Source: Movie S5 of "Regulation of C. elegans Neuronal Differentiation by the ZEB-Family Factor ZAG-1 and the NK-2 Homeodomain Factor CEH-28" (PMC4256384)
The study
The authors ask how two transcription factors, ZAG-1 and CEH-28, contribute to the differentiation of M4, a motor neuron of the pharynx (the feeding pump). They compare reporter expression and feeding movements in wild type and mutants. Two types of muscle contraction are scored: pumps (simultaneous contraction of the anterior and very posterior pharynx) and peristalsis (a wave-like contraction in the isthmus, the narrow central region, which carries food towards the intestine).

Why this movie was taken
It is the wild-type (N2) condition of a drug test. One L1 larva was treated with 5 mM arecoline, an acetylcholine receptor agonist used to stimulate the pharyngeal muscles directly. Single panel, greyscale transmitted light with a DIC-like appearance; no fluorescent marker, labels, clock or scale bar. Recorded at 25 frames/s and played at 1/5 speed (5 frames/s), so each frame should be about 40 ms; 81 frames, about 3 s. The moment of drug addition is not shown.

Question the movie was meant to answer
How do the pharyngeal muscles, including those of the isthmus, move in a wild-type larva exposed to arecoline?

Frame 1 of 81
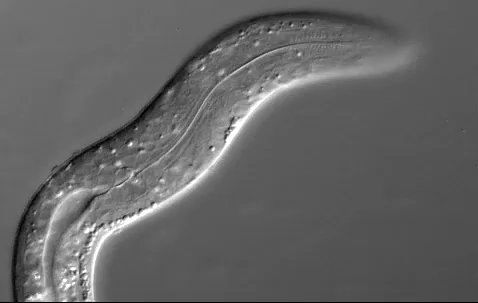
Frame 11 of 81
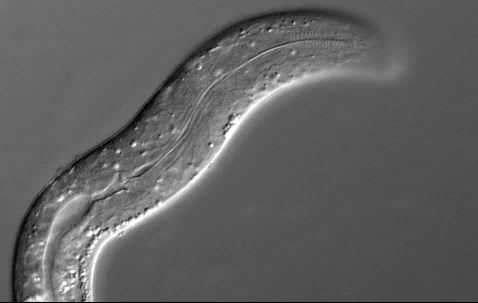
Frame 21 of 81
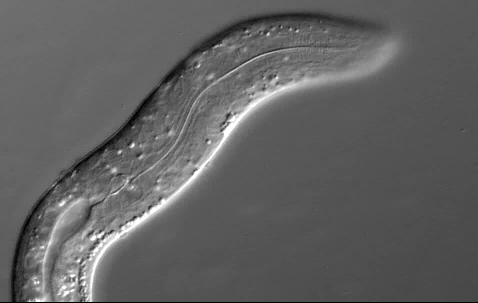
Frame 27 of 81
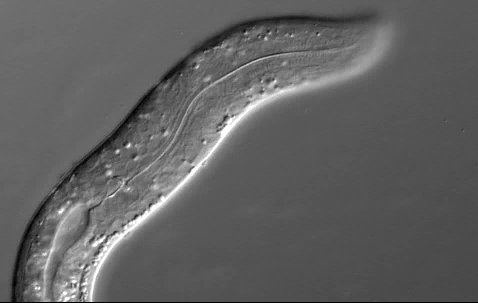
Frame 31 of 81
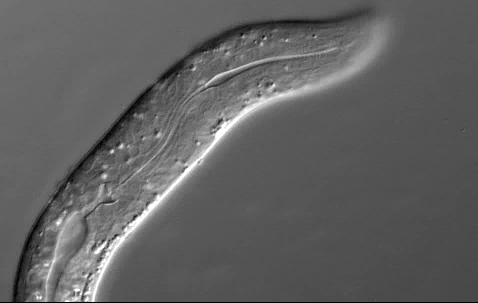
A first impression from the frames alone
Posterior isthmus opens at its own site beside the bulb, before the bulb relaxes and behind a stretch that stays thin. Seen: a spindle-shaped opening forms directly ahead of the grinder while the bulb is still contracted. The front isthmus is open separately, and the lumen between stays narrower (frames 10-11, 33-34, 55, 69-70). The opening then lengthens forward (frames 12, 35, 74) before closing from front to back. Known: isthmus peristalsis is described as travelling from the centre of the isthmus to its rear. Inference: excitation may start at the bulb end, or at several sites, with backward order only in relaxation. Bath agonist reaching receptors along the whole muscle, or electrical spread from the bulb, could do this. A forward-extending onset with a backward offset would differ from a simple travelling wave.

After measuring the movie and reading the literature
Worm throat opens twice per pump under arecoline
In one arecoline-treated worm larva, all four throat pumps show a separate opening beside the grinder; a brief, later version occurs in several pumps of serotonin-treated and untreated larvae, so the site looks normal and what differs in this animal is that it opens earlier and stays open longer.

Tests that came out short first. Forward spread of the rear opening was not found. Muscle excitation could not be tested, because there is no calcium signal. Each condition is one animal.

The pharynx moves food by pumps (front and bulb contract together) and by peristalsis (a wave along the isthmus). The first reader saw, in an arecoline-treated larva, an opening beside the grinder before the bulb relaxed, with a thin stretch ahead of it, and proposed that excitation starts at the bulb end.

The core sighting holds in 4 of 4 pumps. Straightened lumens show a rear opening against the grinder and a separate anterior opening. Between them, contrast never rises more than 3.2 above rest. However, it falls 13-23 units after each pump, and in this optical method a lumen can lose contrast as it begins to open, so a slight opening may be hidden. The rear opening's front edge barely moves. Whether rear leads front depends on the measure; one pump reverses.

Controls say the site itself is not a drug product. In serotonin-treated wild type, 2 of 2 pumps without peristalsis show an isolated rear opening for one frame. In the untreated larva, 2 of 3 trackable pumps without scored peristalsis show a small brief one, and pump 2 shows none. This largely meets the first reader's own refutation condition, though not in every untreated pump.

Timing differs. In serotonin the rear opens two frames after the anterior; in untreated pumps it appears about when the grinder has returned; in arecoline it opens with or before the anterior (by dark trough) and lasts 4-10 frames. That earlier start is not explained by a normal pump alone. The same measure detects a clear travelling wave in serotonin but barely registers the untreated wave in the mid zone, so it is not equally sensitive everywhere.

In zag-1 mutants with arecoline, a prolonged rear widening is visible by eye, but contrast falls rather than rises and I do not count it as measured. Zag-1 without arecoline shows none, with unproven sensitivity.

The source paper already reports a prolonged contraction after every pump (legend, Table 2). Its figures viewed, 3 and 5, show no feeding movements. The nearest paper opened, PMC6499512, reports prolonged posterior contraction dependent on GAR-3 and separate centre and posterior calcium timing. What remains is a modest refinement: in one arecoline animal, an early, long rear opening with little visible mid-isthmus passage. Faster imaging, calcium and several animals per condition would settle it.

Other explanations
1. Independent excitation at the bulb end spreading forward, about 12%. For: rear leads or ties by trough in 4 of 4. Against: front edge nearly fixed; order reverses in B by contrast; same site opens without arecoline.

2. Ordinary peristalsis whose mid passage is hidden by 40 ms sampling or DIC contrast, about 15%. For: the anterior opening retreats from about 0.7-0.99 to 0.45-0.55; mid contrast changes just afterwards in 4 of 4; in S1's scored peristalsis (frames 32-36), clear by eye, my mid measure read only -7 to +1, so it can miss one in that movie. Against: rear opens before the wave arrives; in S3 the same measure catches a wave plainly (mid +60 at frame 22).

3. Passive filling by fluid pushed or trapped behind the closed mid isthmus, about 8%. For: rear contrast jumps when the grinder returns (A 12, B 35). Against: opening starts up to five frames earlier. Pressure was not measured.

4. Focus, bending or drift artefact, below 3%: it repeats in 4 of 4 pumps at changing postures.

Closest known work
PMC6499512 (nearest; opened, passages; figures and movies not viewed), same laboratory. Same: agonists drive pumping and peristalsis; eat-2 mutants have up to nearly fourfold longer posterior isthmus contraction with late rear relaxation, dependent on GAR-3; calcium measured separately in centre and posterior isthmus (33±4 ms delay, shorter in gar-3). It states that posterior pm5 stays relaxed during a pump. Left as new: a rear opening early in the pump with a thin stretch ahead of it under arecoline, and brief rear openings in some pumps scored as having no peristalsis.

PMC4256384 (source; opened): same movie, prolonged opening reported, no spatial breakdown.

PMC4267947 (abstract only): bulb muscle is driven through gap junctions.

Not opened: Shimozono 2004, Steger and Avery 2004, Avery's classic descriptions; these may contain the rear opening.

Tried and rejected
Peak-to-peak contrast is not monotonic, so I added dark trough and aligned profiles. First S1 and S6 traces failed; re-run with guided midlines: S1 frames 1-10 (pump 1) still failed, front zone unreliable later. S6 guided rear contrast fell by up to 30 in both pumps (frames 8-10, 16-18, 43-46) instead of rising, so S6 rests on eye only. S2 and S4 rear traces flat or slightly down. Forward-spreading onset tested and not supported.

